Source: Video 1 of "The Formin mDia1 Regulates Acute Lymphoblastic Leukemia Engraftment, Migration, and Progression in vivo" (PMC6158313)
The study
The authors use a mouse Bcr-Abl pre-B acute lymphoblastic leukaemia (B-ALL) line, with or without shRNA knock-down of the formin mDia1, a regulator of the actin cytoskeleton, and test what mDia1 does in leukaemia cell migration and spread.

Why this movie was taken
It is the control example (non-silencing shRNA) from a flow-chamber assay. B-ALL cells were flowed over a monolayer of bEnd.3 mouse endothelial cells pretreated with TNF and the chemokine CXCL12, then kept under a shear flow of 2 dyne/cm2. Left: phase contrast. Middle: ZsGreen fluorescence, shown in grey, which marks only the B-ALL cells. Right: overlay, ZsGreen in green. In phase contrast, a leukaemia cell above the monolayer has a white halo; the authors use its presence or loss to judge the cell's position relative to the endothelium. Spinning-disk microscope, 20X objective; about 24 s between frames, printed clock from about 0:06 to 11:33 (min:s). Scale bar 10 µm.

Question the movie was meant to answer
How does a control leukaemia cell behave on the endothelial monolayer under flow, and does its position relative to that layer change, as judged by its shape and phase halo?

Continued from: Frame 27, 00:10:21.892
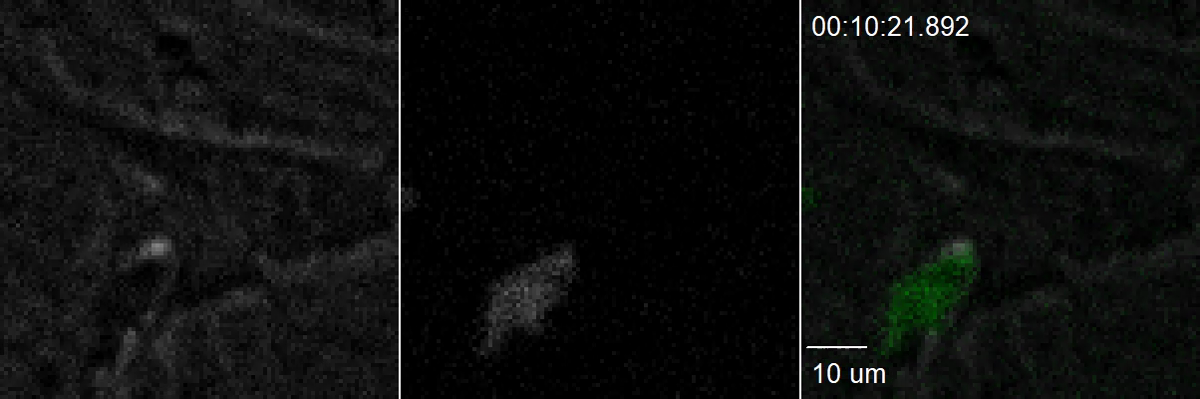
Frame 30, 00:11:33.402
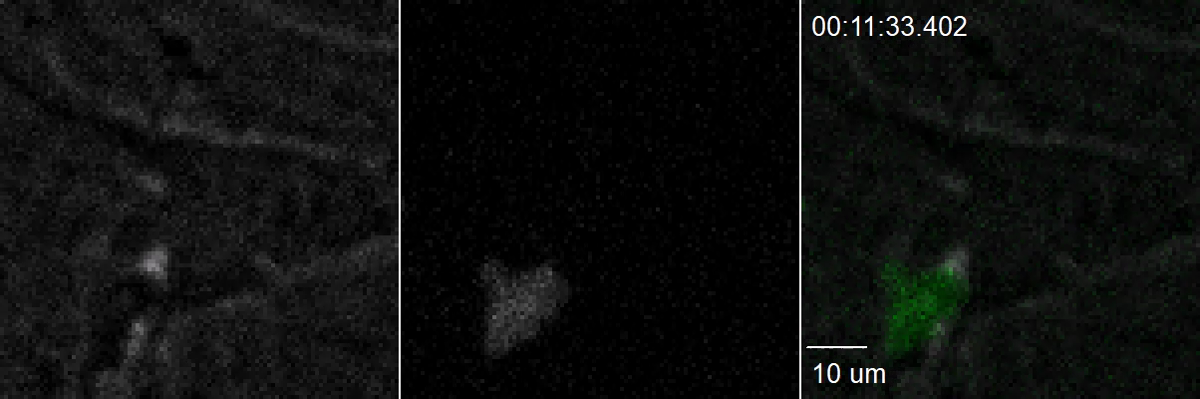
The B-ALL cell stops advancing beneath the endothelium and starts a new protrusion sideways. Its leading tip stays near the second ridge for all 72 s, while its rear closes in by about 4 µm (3-4 µm/min), so the body shortens from about 23 to 18 µm and broadens. The narrow front process thickens by 10:45 and has become a blunt wedge by 11:09. By then a lobe has emerged from the opposite flank; it reaches about 5 µm by 11:33, pointing away from the ridge. With the front blocked or strongly adherent, actin assembly has probably moved to a new site while actomyosin keeps pulling the rear in, which could be the start of a turn.

The phase-bright spot still follows the rear and no halo encircles the cell, so it remains abluminal to the end. This control therefore arrested, transmigrated and crawled beneath the sheet; mDia1's share needs the knock-down comparison. The ZsGreen patch at the field's edge dims step by step and is almost gone by 11:09. That fits a second cell crawling slowly out of view or out of focus at least as well as one losing its hold.

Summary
TNF- and CXCL12-treated endothelium can present adhesion molecules and chemokine that, in other leukocytes, activate integrins and let cells arrest, polarise and cross. These molecules are not imaged here. The endothelium is bare at 0:06. A B-ALL cell, probably passing, appears at the field's edge at 1:17, and a haloed cell, probably a different one, sits on the sheet by 1:41. It holds against shear while changing shape, shifts about 6 µm along the probable flow axis by 2:52, then moves back, so one of these legs ran against the flow. It is centred on an endothelial ridge by 3:16. From 4:03 it shows a thin process, and between 4:27 and 6:02 its contents pass through a narrow waist into a halo-free lobe. Its front forks at 6:49 as its tail is leaving the ridge, and the tail is clear by 7:13. Beneath the sheet it withdraws one lobe by 8:24, elongates, and crawls at about 7-8 µm/min until it stalls near a second ridge and protrudes sideways by 11:33. Actin assembly in front and actomyosin contraction behind probably drive this, with mDia1 perhaps supporting either.

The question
The movie answers the question clearly for this one cell. The control cell arrests under flow, stays luminal for about two and a half minutes, transmigrates in roughly another two to three, and then migrates beneath the endothelium. A complete halo and compact body mark the luminal phase (1:41-4:03, clear at 3:16). The cap-and-lobe shape with a shrinking halo marks crossing (4:27-6:02). By 7:13 the halo is lost and the body is flat and lobed, and no full halo returns by 11:33. Position is inferred from phase and shape, without a side view. In the paper's companion movie, one mDia1 knock-down cell also sends out a thin process at about 9-10 min but withdraws it and still has a halo near 28 min. A process alone is therefore not a crossing; the transfer of the whole body is. One cell of each kind cannot show how often this happens or what mDia1 contributes.

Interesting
1. The cell crosses beside an endothelial ridge, which looks continuous afterwards. This could mean a junctional route that closes quickly, or a transcellular pore near a cell edge. Neutrophils, in other work, prefer junctions where one endothelial cell's membrane overlaps its neighbour [PMC8437435]. The location is fairly certain; the route is not. Labelled VE-cadherin and membrane, imaged in fast z-stacks, would distinguish them.

2. Beneath the sheet, the cell forks, keeps one lobe, then stalls at a second ridge and starts a side protrusion. The surviving lobe pauses, then surges as the other disappears, so the cell may choose paths by competition between protrusions, perhaps around endothelial adhesions. The shape changes are clear; the obstacle is a guess. Imaging F-actin and myosin in the leukaemia cell alongside endothelial paxillin, then inhibiting myosin II, would test this.

3. Other B-ALL cells pass without stable arrest. Some appear as streaks, and at 2:04 and 2:52 a phase-bright body and a ZsGreen body lie about 30 µm apart, probably one cell moving between exposures. Leukaemia cells may differ in integrin activation or CXCR4, or local endothelium may differ in adhesiveness. Confidence is low because few cells are seen. Fast imaging of many cells with CXCR4 or integrin-activation reporters, and mapped endothelial VCAM-1, would help.

